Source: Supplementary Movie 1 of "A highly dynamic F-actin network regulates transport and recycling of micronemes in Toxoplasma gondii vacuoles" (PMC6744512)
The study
Toxoplasma multiplies inside a host cell, within a parasitophorous vacuole, by forming two daughters inside each mother. The authors ask what happens to the mother's micronemes, small secretory organelles, during this process. They tag the microneme protein MIC2 with HaloTag and apply two dyes hours apart, so that older and newly made protein can be told apart.

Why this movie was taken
It is a live view of the two MIC2 pools together, in a vacuole at the two-parasite stage grown in human fibroblasts. No drug treatment is described. Magenta is MIC2 labelled first (older, from the mother); green is MIC2 made later and labelled with the second dye. White means both signals overlap in the image. Parasite outlines are not labelled. Live structured illumination microscopy (SIM), single panel. Printed clock, apparently minutes:seconds, from 0 to about 2 min 24 s; 15 frames, about 10 s apart if evenly spaced. Scale bar 5 µm. Cyan arrows were added by the authors.

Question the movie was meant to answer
Where are the older and newer MIC2 signals in a living vacuole, how do they move, and how do they relate to each other over time?

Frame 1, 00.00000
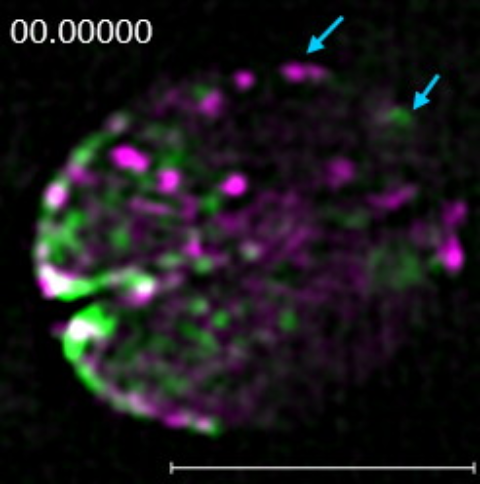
This vacuole holds two Toxoplasma parasites, each with a polarised secretory system. MIC2 is a transmembrane adhesin. From other work, it is made in the ER, passes through the Golgi and endosome-like compartments, and is stored in micronemes, mostly near the apical end. When calcium rises, micronemes release it there, and it couples host-cell contact to the actin-myosin motor for gliding and invasion. During endodyogeny two daughters assemble inside the mother, so her micronemes must be inherited, destroyed or left behind. Labelling in sequence separates these fates from fresh synthesis.

Both parasites already carry both pools. The strongest accumulations, where older and newer MIC2 overlap, face each other across the cleft and are probably the two apical ends. From there MIC2 continues along the cell periphery in a mixed band, so maternal protein seems to share the normal microneme location with new protein. Overlap at this resolution does not prove they share an organelle. Elsewhere the pools separate: older MIC2 sits in discrete spots in one parasite and near the opposite, presumably basal, end. Newer MIC2 forms weaker interior puncta, perhaps in transit, and a dim diffuse patch about 0.8 µm across near that same basal end, so new protein is not absent there. The arrows mark one older and one mainly newer deposit far from the apices. Whether these move cannot be judged yet, and without outlines, daughter buds cannot be identified.

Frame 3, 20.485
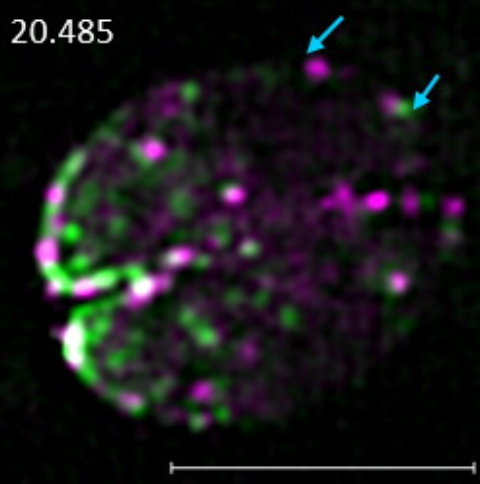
Both MIC2 pools are being rearranged within seconds, so the maternal protein sits in mobile carriers as well as in stable stores. The peripheral bands persist, though near the cleft the upper parasite's dense mixed patch now resolves into alternating older-rich and newer-rich segments. This suggests neighbouring organelles, or local domains, with different MIC2 histories.

The interior behaves differently. One older deposit deep in the upper parasite barely moves but gains partial overlap with newer MIC2, while those nearer its apex shift or disappear, perhaps leaving the focal plane. Toward the presumed basal end, scattered older deposits give way to a row about 2 µm long, suggesting carriers aligned on a shared route. Actin filaments with a myosin would be a plausible track, but neither is labelled, and 10-second sampling cannot link individual spots securely. Beside that row, a bright deposit carrying both pools appears within the diffuse basal patch of newer MIC2, so the basal region is not purely a store of older protein.

The arrowed older deposit compacts from an elongated pair into one spot, still at the periphery. The arrowed newer deposit stays nearly in place, now with older MIC2 clearly beside it; fusion is not shown.

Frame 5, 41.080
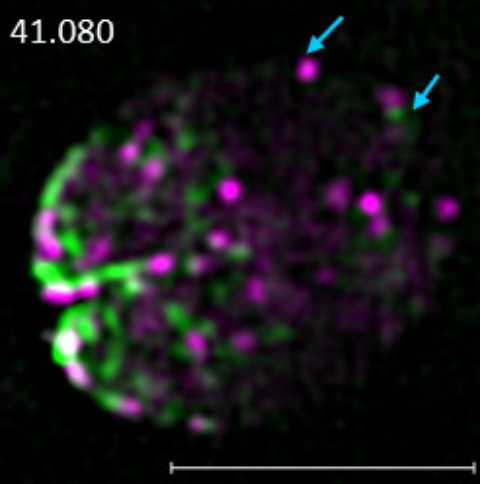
Peripheral MIC2 stays anchored as a population. In the upper parasite, newer MIC2 now forms a nearly continuous band along the cleft, with older MIC2 in two patches on its outer side. At both apices, however, older MIC2 is displaced from newer MIC2 in much the same direction by about 0.1 µm, so slight movement of the parasites between the two exposures probably accounts for much of this split, and it is weak evidence for sorting. The older deposit at the band's inner end appears to stretch, then round up, within 20 seconds, as neighbouring micronemes sliding or turning would do.

The deep older deposit remains confined but loses its newer overlap, suggesting transient contact rather than fusion. The arrowed older deposit shifts only slightly along the periphery. In the other arrowed pair, the two signals overlap and then reorient, in the opposite sense to the displacement at the apices, while staying together. This is consistent with tethering or a shared compartment.

The basal row breaks up around two older deposits that persist, one bright and one outermost, so individual deposits may be held there while others turn over. This weakens my shared-route idea. A newer-MIC2 arc appears near the lower parasite's apex; one frame cannot establish a daughter bud.

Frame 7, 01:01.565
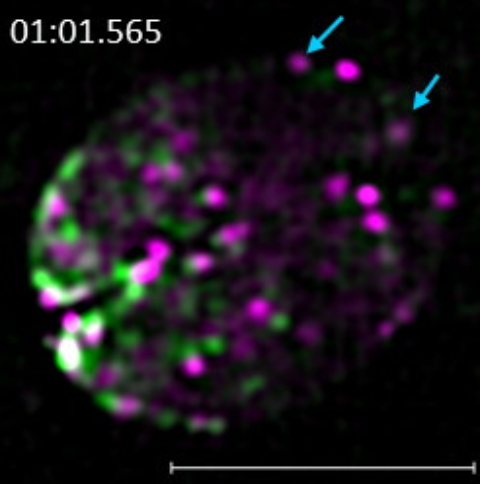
Older MIC2 now shows two behaviours: a cluster that stays near the basal end, and deposits that appear or change within one sampling interval. Three or four basal deposits, and one beyond them, hold their arrangement while another joins only briefly, suggesting local retention. The residual body, where parasites stay connected in other vacuoles (PMC5375643), is a plausible holding site but is unlabelled.

At the periphery, a faint older deposit appears between the two arrowed positions, then a bright one lies 0.3 µm closer to the first arrow. As it brightens, the second arrowed pair is lost, leaving a weak mixed spot deeper in. Transport of the older component along the cortex would fit; so would a carrier entering focus. Either way, lasting tethering of that pair loses support.

Along the cleft, an older deposit elongates, then resolves into two touching deposits where newer-MIC2 bands from both parasites converge, perhaps a sorting or contact site. Across from it, a small older-rich deposit appears on the cleft side of the lower parasite's mixed apical store, so older MIC2 may be joining or surfacing from that store. The lower parasite's newer-MIC2 arc fragments and fades, making a stable daughter bud less likely.

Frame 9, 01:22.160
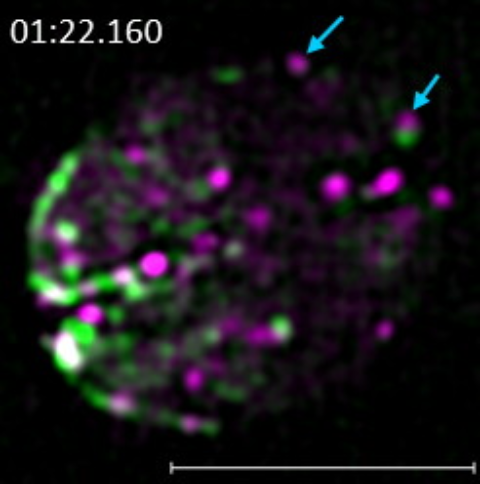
Older and newer MIC2 repeatedly come together and separate without lasting mixing, more like neighbouring carriers or subdomains than steady blending. The second arrowed pair returns: its weak mixed spot brightens, then resolves into touching older and newer deposits, so I discounted tethering too quickly. A similar pair inside the lower parasite overlaps, then lies side by side again. A tethered pair rotating through the focal plane would look like this; brief docking by separate carriers also would.

At the cleft, the two touching older deposits become one elongated mixed deposit. Ten seconds later a round, older-only deposit sits about 0.5 µm from a mixed spot left on the newer-MIC2 band. Separation of carriers fits, perhaps even fission, though no connecting membrane is visible. On the lower apex, older MIC2 spreads along the cleft face, then gathers into one round deposit against a newer neighbour. Along the upper parasite's outer margin, older MIC2 has fallen to about half its starting signal while newer MIC2 persists, so the two pools in that band are not locked together.

The bright older deposit near the first arrow gives way within 10 seconds to a newer-rich mixed spot about 0.3 µm away, which then fades; brief association or a change of focus both fit. The arrowed deposit holds. Basally, two older deposits stay while those between them turn over, so retention there applies to individual deposits, not the whole cluster.

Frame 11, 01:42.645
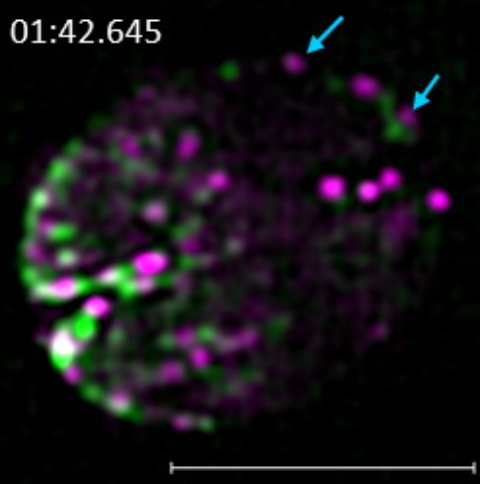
At the cortex, older MIC2 now looks transported as well as retained. A deposit reappears between the arrows, then lies about 0.5 µm farther toward the second arrow 10 seconds later, while the first arrowed deposit barely moves. If this is one carrier, it is heading away from the first arrow, opposite to the earlier shift. A thin strand of newer MIC2 now reaches from the second arrowed pair toward it. This could be a tubular carrier or several carriers on one track, perhaps actin, though neither is labelled.

Basally, the elongated deposit resolves into two about 0.4 µm apart, between two stable neighbours. It was probably two touching organelles, though fission is possible.

At the cleft, the older-only deposit stays against the newer-MIC2 band and elongates along it, weakening the case for departure after fission. The lower parasite's apex keeps its older, newer and mixed deposits in the same order, suggesting anchored neighbours. The pair inside that parasite is no longer recognisable, so lasting tethering is less likely there.

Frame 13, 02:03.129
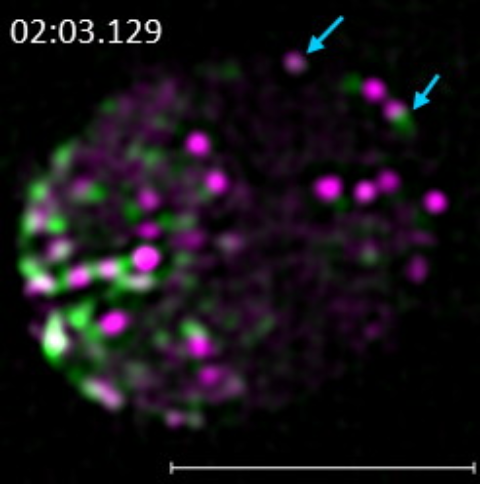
At the lower parasite's apex, an older-MIC2 deposit separates from its newer neighbour while the large mixed apical store stays put. The deposit edges across the cleft, then ten seconds later lies about 0.4 µm back inside the parasite. If this is one carrier, retrograde movement out of the apical pool is plausible. The neighbours I called anchored are therefore only partly so.

Along the upper cleft, an elongated older patch resolves into a beaded row of older-rich deposits on the newer band, which fits discrete micronemes packed side by side.

At the cortex, older deposits beside the second arrow converge from about 0.8 to 0.5 µm apart. The newer strand between them is lost, and newer MIC2 now lies on the outer side of each, so several carriers fit better than one stable tubule.

Four basal older deposits hold their arrangement, supporting retention. Inside the lower parasite, a mixed deposit resolves into a touching older-newer pair, perhaps the earlier one, reopening tethering there.

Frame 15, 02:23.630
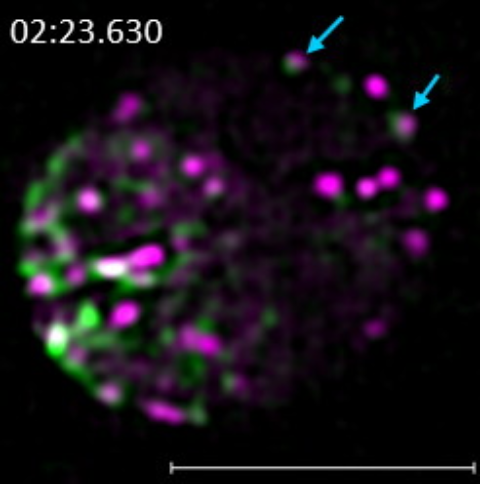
At the cortex, newer MIC2 now builds up on the first arrowed older deposit. A faint newer overlap dims, then returns stronger, leaving newer MIC2 against that deposit. A separate newer spot between the arrows moves from about 1.1 to 0.8 µm away and then stays there, so it is not the one that arrives. Docking of another carrier fits, but so does a paired deposit turning or coming into focus. Beside the second arrow, the older deposits that had converged move apart from about 0.5 to 0.8 µm. The arrowed one does the moving while its neighbour stays put, so that approach did not lead to fusion.

In the lower parasite, the deposit that left the apical pool drifts another 0.25 µm inward, strengthening retrograde movement. Farther along its edge, a small older deposit lengthens into a streak about 0.6 µm long, perhaps from lined-up micronemes.

Along the upper cleft, the middle bead becomes strongly mixed while its large older neighbour stretches against it; closer packing explains this without membrane fusion. That parasite's outer margin fades in both pools while older MIC2 along the cleft stays strong, which could be redistribution or a slight change of focus. Four basal older deposits still hold position and a fifth brightens about 0.7 µm from the outermost, so maternal MIC2 remains both mobile and retained.

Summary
Toxoplasma stores MIC2, an adhesin needed for gliding and invasion, in mostly apical micronemes. Here maternal and newly made MIC2 coexist in both parasites from the start, sharing presumed apical stores and nearby peripheral bands. The band along the cleft persists to 2:24 while its older-rich and newer-rich parts rearrange (0:20, 2:03–2:24), so a stable population appears to contain mobile organelles. The upper parasite's outer margin is less stable: its older signal has roughly halved by 1:22 and its newer signal by 2:24, through redistribution, a change of focus or, for the newer dye, some bleaching.

Older MIC2 is also retained far from the apices. The outermost basal deposit stays from 0:20 and others turn over around it, until four hold a fixed arrangement from 1:43 to 2:24. Elsewhere, older and newer deposits touch and part, notably beside the second arrow (0:20–2:24). Between the arrows older deposits come and go until one settles from about 1:53. From 1:43 to 2:24 one older deposit appears to leave the lower parasite's apical pool. Ten-second sampling and focus changes make individual tracks uncertain, and the vacuole's slow drift of 0.2–0.3 µm weakens the smallest reported movements.

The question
The movie answers partly. Location is clearest: both pools occupy the apical and peripheral stores (0:00), whereas the compact basal deposits are predominantly older MIC2 (0:20–2:24). A diffuse patch of newer MIC2 near that end at 0:00–0:20 fades over the first minute or so. Movement is clear for the population, since deposits reposition while others stay (1:43, 2:03, 2:24), but routes and directions are tentative. Older and newer signals overlap, touch and separate repeatedly (0:20, 1:22, 1:43), which suits distinct neighbouring carriers or subdomains; neither fusion nor a shared organelle is shown. At 0:41 the older signal at both apices is displaced together by about 0.1 µm, so separation of the pools there should not be read as sorting. Maternal MIC2 evidently persists alongside new protein, consistent with inheritance or recycling. Transfer into daughters is not seen, because no daughter bud or parasite boundary is labelled.

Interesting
First, the compact basal deposits contain little newer MIC2: the newer-to-older signal ratio there is more than tenfold below that at the apices. They could be a holding site for maternal micronemes, perhaps the residual body, or a degradative store. In other work an F-actin network connects parasites through that body and allows vesicles to be exchanged (PMC5375643), and a labelled vacuole elsewhere in this study shows older MIC2 along such an actin bundle. I am fairly sure of the enrichment, unsure of the site. Swapping the dyes, marking the residual body and lysosome-like compartment, and following vacuoles for hours would test this.

Second, an older deposit lies beside the lower apex at 1:43 and about 0.5 µm farther inside at 2:24. Retrograde transport could return stored micronemes to circulation; confidence is low to moderate. Rab11A vesicles move both ways between the poles in other work (PMC7255593), so two-way traffic is plausible. Faster 3D tracking with labelled F-actin, then actin disruption or myosin F depletion, would test the route and motor.

Third, the older–newer pair by the second arrow repeatedly reappears, suggesting tethering or brief docking. Confidence in one persistent pair is low. Simultaneous two-colour imaging would exclude channel delay, and correlative electron microscopy would show whether one membrane encloses both pools.

